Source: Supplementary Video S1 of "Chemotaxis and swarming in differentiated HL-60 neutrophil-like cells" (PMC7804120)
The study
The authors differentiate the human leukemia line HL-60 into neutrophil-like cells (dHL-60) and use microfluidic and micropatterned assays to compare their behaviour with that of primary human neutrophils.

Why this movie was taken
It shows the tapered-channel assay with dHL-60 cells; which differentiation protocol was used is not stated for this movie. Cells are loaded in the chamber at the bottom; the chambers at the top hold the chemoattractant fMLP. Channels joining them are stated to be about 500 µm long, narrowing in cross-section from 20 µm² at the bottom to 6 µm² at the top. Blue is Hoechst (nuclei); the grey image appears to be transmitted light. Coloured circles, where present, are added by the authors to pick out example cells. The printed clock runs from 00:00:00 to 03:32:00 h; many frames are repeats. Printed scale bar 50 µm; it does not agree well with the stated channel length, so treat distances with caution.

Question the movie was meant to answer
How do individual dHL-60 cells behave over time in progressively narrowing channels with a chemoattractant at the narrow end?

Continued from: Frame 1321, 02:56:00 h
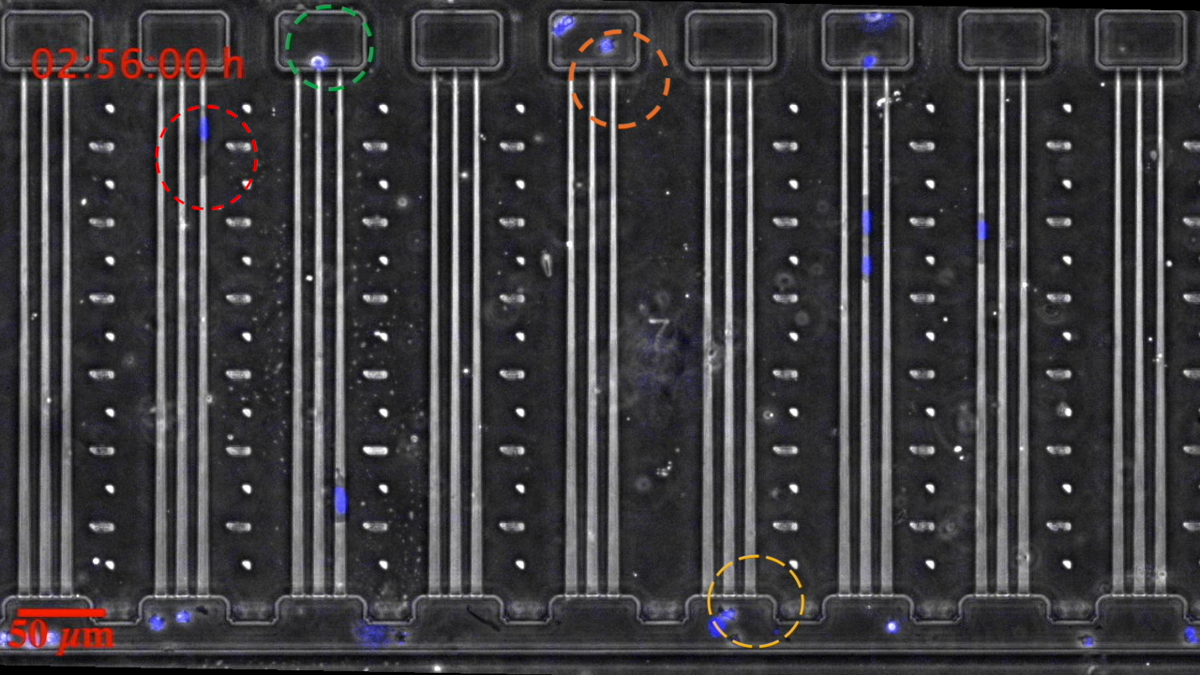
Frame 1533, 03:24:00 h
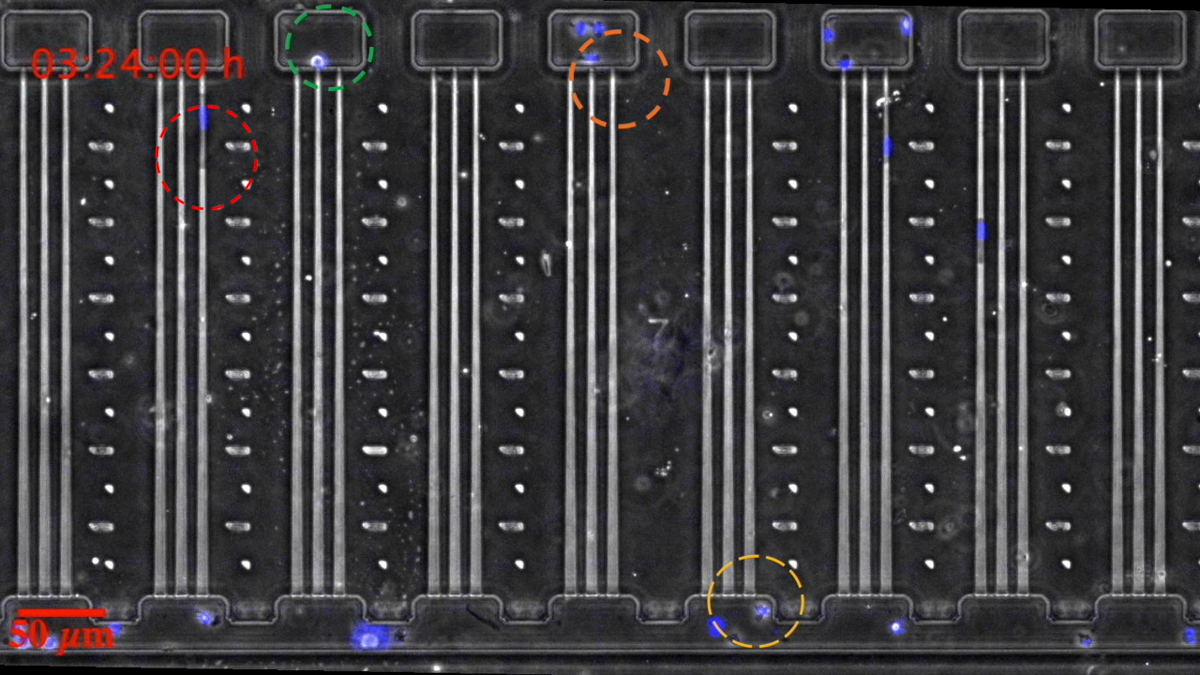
Traffic thins toward a standstill except in the seventh group, where both tandem dHL-60 climbers finish. Their steps fall from about 14% and 12% to 4–9% per 4 minutes; the leader reaches the exit by 188 min, the follower by 196 min. Both slow together although the follower is still in a wider section, so the taper alone does not explain it. The late entrant, just out of the same channel, keeps its nucleus over the exit until about 188 min, so it may hinder fluid escape or fMLP supply; resistance from the leader is another possibility. The pair's nuclei drift slightly apart, giving no sign of the follower pushing. By 204 min one of that chamber's four cells, possibly the follower, has turned back about 15% down the adjacent channel.

The eighth-group climber holds position about 70% up for 28 minutes, and the compact-nucleus cell gains only about 2%, so loss of net propulsion can outlast the earlier pauses. A rounded third-chamber cell also stays put, probably arrested.

The third-group descender reaches the loading chamber by 180 min. No loading-chamber cell commits to climbing, even those near mouths; a flattening gradient or reduced responsiveness could explain this.

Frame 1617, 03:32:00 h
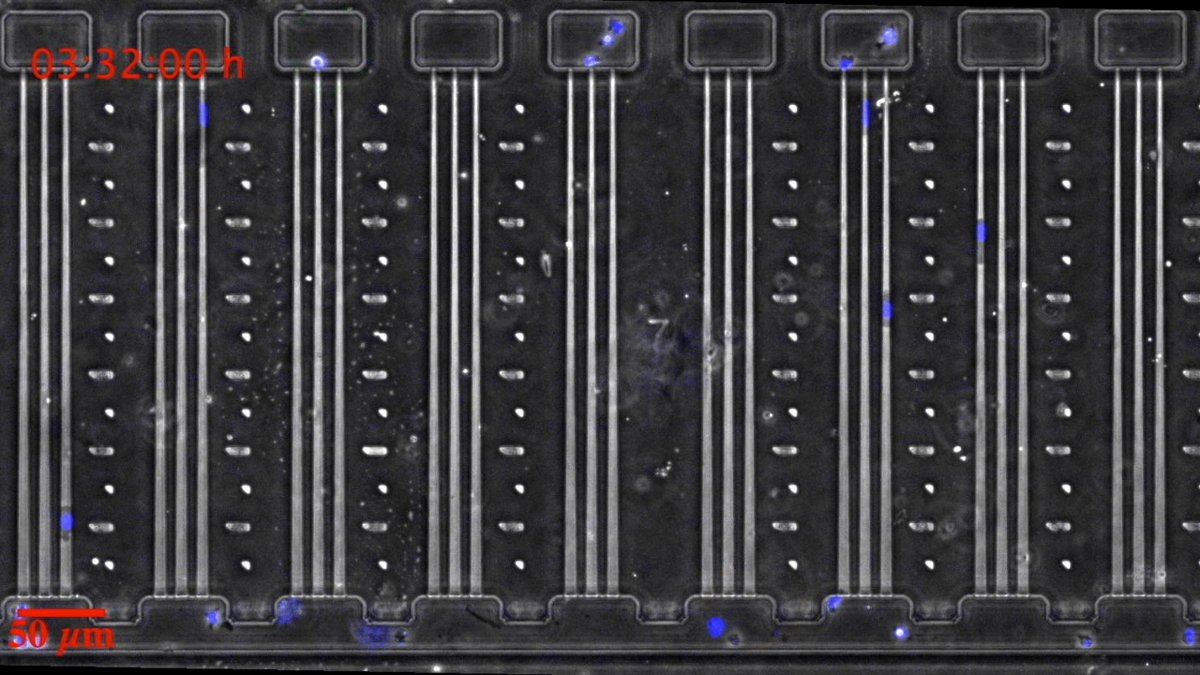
DHL-60 cells are still responsive at the end of the recording. A loading-chamber cell reaches a first-group mouth by 208 min, and its nucleus is about 14% up by 212 min. This corrects my suggestion that traffic was nearing a standstill and weakens a globally flattened gradient or lost responsiveness as the cause of the lull.

Retreat from fMLP also continues. In the seventh group, one descender covers about 20% and then 11% of its channel per 4 minutes, slowing as its path widens, so its propulsion or reversed polarity probably fluctuates. A chambermate's nucleus, apparently stretched along the exits at 208 min, is about 8% down the middle channel by 212 min. The returned sixth-group cell, if tracked correctly, crawls along the loading chamber to the seventh group's mouth, so it remains motile.

The eighth-group climber, compact-nucleus cell and rounded third-chamber cell make essentially no progress. Cells under the same nominal taper thus end climbing, retreating or arrested, pointing to strong individual differences in polarity and propulsion alongside nuclear confinement.

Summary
DHL-60 cells climbed toward fMLP in narrowing channels but often did not stay at the source. In neutrophils, fMLP acts through FPR1, with actin-driven extension at the front and myosin contraction at the rear; this movie labels only nuclei. Five cells were in channels at 0 min, and the first two reached the chambers by 12 min. By 24 min one arrival had reversed. All four earliest arrivals had turned back by 56 min, and the first full round trips ended by 52–60 min. Climbers and descenders moved simultaneously, even in one channel, which argues against flow. Nuclei lengthened in the taper and became compact after exit (third group, 84–88 and 132–136 min), so they deform reversibly. Speeds ranged from about 30% to 1–2% of the channel per 4 minutes. In the seventh group a chamber resident reached down a climber's channel (about 128–148 min); the climber lost ground, stalled, and resumed once the resident withdrew. Traffic thinned after about 176 min, yet a new cell was climbing at 212 min while others retreated or sat nearly arrested.

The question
Partly answered. Individual cells showed four behaviours: persistent climbing (third-group cells, 36–88 and 88–136 min), reversal and oscillation (fifth-group cell, 16–44 min, if the two cells in its channel kept their order), full retreat to loading, or retrotaxis (52–60, 120–124 min), and slow or arrested migration (second-group compact-nucleus cell, about half-way at 88 min and still inside at 212 min). Many climbers slowed near the narrow end, but some slowed in wide sections and others hardly braked, so narrowing alone does not set the outcome. In straight channels toward fMLP, about 88% of healthy-donor neutrophils crossed 500 µm persistently and about 2% oscillated (PMC4260850). Turning back looks commoner here, but cell type and geometry both differ. The movie cannot separate chemotaxis from confinement: it has no fMLP-free or straight-channel control and no gradient readout. Four-minute sampling also leaves some identities uncertain after cells enter a chamber.

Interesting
1. Retreat seems reversible. A fifth-group descender reached its mouth by 108 min, and probably the same cell re-entered the fMLP chamber by 128 min; another probably turned straight into the next channel at 72–76 min. Retreat may reflect a flat chamber gradient or transient desensitization rather than lasting loss of responsiveness. Moderately sure. Test: sparse, individually labelled cells with a Rac or PI3K reporter and a fluorescent gradient tracer.

2. Climbing speed probably depends on the individual cell. The seventh-group late entrant took about 172 min to exit. Part of that was the obstruction, but before it, by 104 min, an adjacent-channel cell with about twice the Hoechst signal had already overtaken it, so nuclear size is not the reason. Differences in nuclear stiffness, contractility or maturation could be; in primary neutrophils, cells with one or two nuclear lobes cross narrower channels more slowly (PMC10309577). Fairly sure of the difference, unsure of the cause. Test: lamin A/C and CD11b measured in tracked cells, plus ROCK or myosin inhibition.

3. Cells sharing a channel may be coupled through fluid or gradient. The late entrant began losing ground before the intruding resident touched it. Later the tandem pair slowed together (176–188 min) while the late entrant sat over their exit. Neutrophils can move fluid and alter gradients in narrow channels (PMC7220926). Moderately sure of the head-on block, low confidence for the tandem pair. Test: tracer beads in the channel, and single versus paired cells with and without side vents.

